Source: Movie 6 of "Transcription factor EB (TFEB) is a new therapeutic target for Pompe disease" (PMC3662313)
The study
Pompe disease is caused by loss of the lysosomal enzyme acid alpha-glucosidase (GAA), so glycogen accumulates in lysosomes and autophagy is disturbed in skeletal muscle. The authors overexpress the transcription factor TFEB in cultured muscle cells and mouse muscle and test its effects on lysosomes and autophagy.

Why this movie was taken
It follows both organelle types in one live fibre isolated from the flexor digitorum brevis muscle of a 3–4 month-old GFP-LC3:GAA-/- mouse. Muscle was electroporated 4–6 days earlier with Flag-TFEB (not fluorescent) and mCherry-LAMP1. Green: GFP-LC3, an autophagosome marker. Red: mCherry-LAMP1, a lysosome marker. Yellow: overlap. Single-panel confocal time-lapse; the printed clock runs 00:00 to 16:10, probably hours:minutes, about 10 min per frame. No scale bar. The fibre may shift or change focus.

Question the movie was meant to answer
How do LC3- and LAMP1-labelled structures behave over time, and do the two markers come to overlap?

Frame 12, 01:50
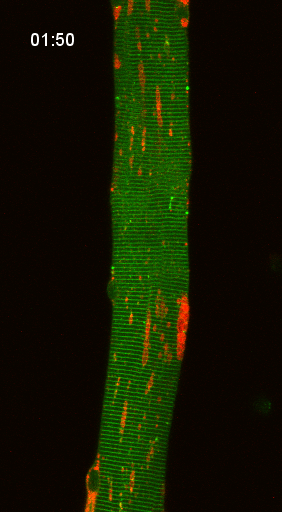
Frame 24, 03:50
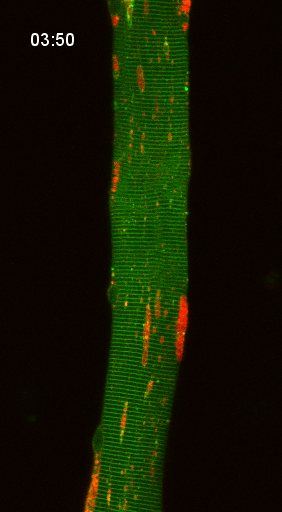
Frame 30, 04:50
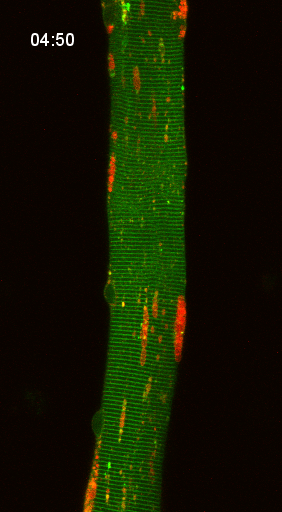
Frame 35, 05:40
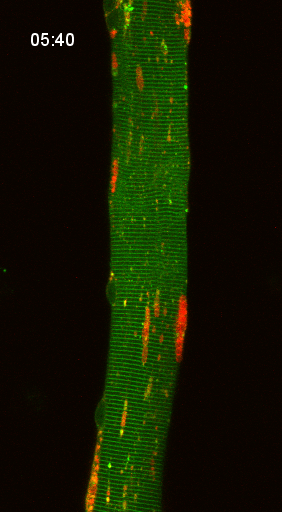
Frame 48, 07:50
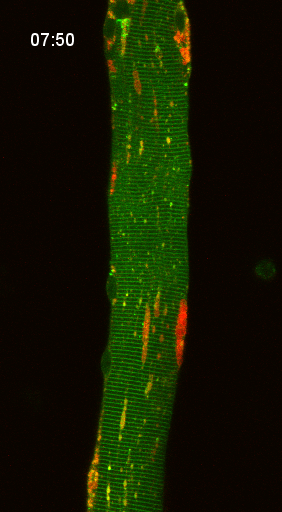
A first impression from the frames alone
LC3 enters lysosome chains at their tips and spreads inward over hours. Seen: at 02:40-03:10 the isolated inner streak has LC3-rich tapered ends and a LAMP1-dominated middle. The middle is still LAMP1-dominated near 05:40-06:20, and the streak is mixed along nearly its whole length by 06:50-07:50, without moving. The notes record mixed ends and later a mixed body, but not what the order implies. Inference: tip-first entry fits autophagosomes arriving along the inter-myofibrillar track and docking at the exposed ends, with contents or membrane then spreading. Direct LC3 conjugation to damaged lysosomes would more simply label every rim at once. Chain ends may thus be the only accessible docking sites in the crowded space between myofibrils, which would limit fusion geometrically in Pompe muscle. A thinner LAMP1 layer at the tips could also make them look mixed first.

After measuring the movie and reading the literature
Ends of one lysosome row gained LC3 first
In one row of swollen lysosomes in a TFEB-treated Pompe mouse muscle fibre, the end pieces gained the autophagy marker LC3 about two to four hours before the larger middle piece, but this was not a general rule in the movies and a slow spread from the tips was not shown.

In Pompe muscle, swollen lysosomes lie in rows between the myofibrils. The first reader saw LC3 at the tips of such rows and proposed that autophagosomes dock there, with LC3 spreading inward for hours. A clear ends-first order is present in 1 of 3 streaks I traced. The tests needed for the mechanism, 3D imaging, photobleaching and a pH-insensitive label, cannot be run on this movie.

In the isolated streak, green along the axis minus nearby sarcomeric green is higher at the ends from about frame 16 to 37; at frames 31-33 the ends are near 50-56 grey levels and the middle near 20. Weak mCherry at the tips is not the explanation, though displaced sarcomeric GFP exaggerates the contrast.

The streak is beaded. mCherry dips of roughly 30-60% separate end pieces from a large middle piece, so the early signal may belong to neighbouring lysosomes. The middle rises mainly over frames 38-50, and the end pieces do not dim.

I first read this rise as having no inward order. A synthetic control corrected that: the centre of the middle piece lags its edges by 3.75 frames, about 38 minutes, more than zero-front simulations give. The edge stretches touch the moving junctions, so neighbouring green could cause the lag, but a shallow inward front is not excluded. It is still much shorter than the two-to-four-hour lead of the ends.

The long chain shows puncta alongside it during the stated frames. Later its upper and lower pieces lead a red centre, and one dip appears to move inward, which favours the first reader in part.

The pattern is not general. Both ends came first in 1 of 9 or 2 of 7 tracked objects in this movie, depending on start frame, and in none at a lower threshold; Movie 2 gave 0 of 29 and Movie 5 gave 1 of 7. That test is weak, since it flags the known streak in one of four settings. Tip excess at frames 14-37 is no larger than before the surge. Bright spots at ends modestly exceed expectation in four of five movies, short of showing that ends are the docking sites.

Piece-by-piece gain is my best reading, at about 55%. Tip entry with spread, and GFP unmasking or direct conjugation, each keep about 20%.

The paper reports the surge and marker overlap, not this order, and a referee doubted that fusion could be followed here. Patchy Atg8a along fly muscle lysosomes is the nearest known result. What remains new is one streak's timing.

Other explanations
1. Tip docking, then inward spread (about 20%, raised). For: ends lead in A, puncta at its ends (frames 16-34), 38 min centre lag inside its middle piece, ends-before-centre and an inward-moving dip in B. Against: dips separate the ends from the middle; edge segments of the middle overlap the junctions; the lag inside the piece is under an hour whereas the ends lead by two to four hours; both-ends-first is rare among tracked objects.

2. GFP brightening within lysosomes (loss of acidity, failed LC3 breakdown) or direct LC3 conjugation, as the main cause of the middle step (about 20%). For: rapid, sustained rise along the piece without a visible delivered punctum. Against: fusion with mixing inside 10 min frames would look alike. Untested: no pH probe, rim and lumen unresolved.

3. Thin mCherry, displaced sarcomeric GFP, or focus change at tapered ends as the complete explanation (about 5%). They exaggerate the effect: the fibre shifts until about frame 16 and correction weakens the contrast. Green alone still leads at the ends and flanking green is stable at about 75-82.

Chain ends as preferred or only docking sites: not established. Rim spots at ends, observed/expected: Movie 6 32/21.6, Movie 5 19/11.7, Movie 7 10/5.9, Movie 2 120/98.7, Movie 4 10/11.7. Four of five lean toward ends, which favours the idea, but frames are pooled and most spots are not at ends.

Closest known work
Nearest opened: PMC4574298 (passages; Drosophila muscle). Same: Atg8a/LC3 labels only parts of elongated muscle lysosomes and puncta move along them; the authors propose ongoing degradation after fusion. Differs: connected fly tubules; the passages read give no ends-first order and no Pompe storage or TFEB.

PMC3662313 (source, opened): same movie and marker overlap, no order along a chain.

PMC4135233 and PMC11118179 (opened, passages): Pompe reviews, fusion nearly absent in build-up areas; no within-chain timing in the passages read.

PMC8732932 (title and opening only, not opened): autophagosome maturation in HEK cells and astrocytes.

Left as new: the two-to-four-hour lead of the end pieces in one beaded streak, with no mechanism.

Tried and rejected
Ratio maps alone: low mCherry inflates ends. Stripe-corrected values in B: flanks contain puncta and lysosomes, so raw green was used. 'Smaller lysosomes first': not supported. 'Autophagosomes dock mainly at ends': modest, pooled excess. Sigmoid fits of end pieces hit bounds; threshold times used. Emptying of end pieces into the middle: no dimming. 'No inward lag at all in the middle of A': withdrawn after the synthetic control. First object tracker, at half of final signal: scored streak A 'even' or 'middle leads', so it failed its positive control and its counts are not used. Onset tracker: sees A in one of four settings; used only as weak evidence. Literature searches found no matching description.

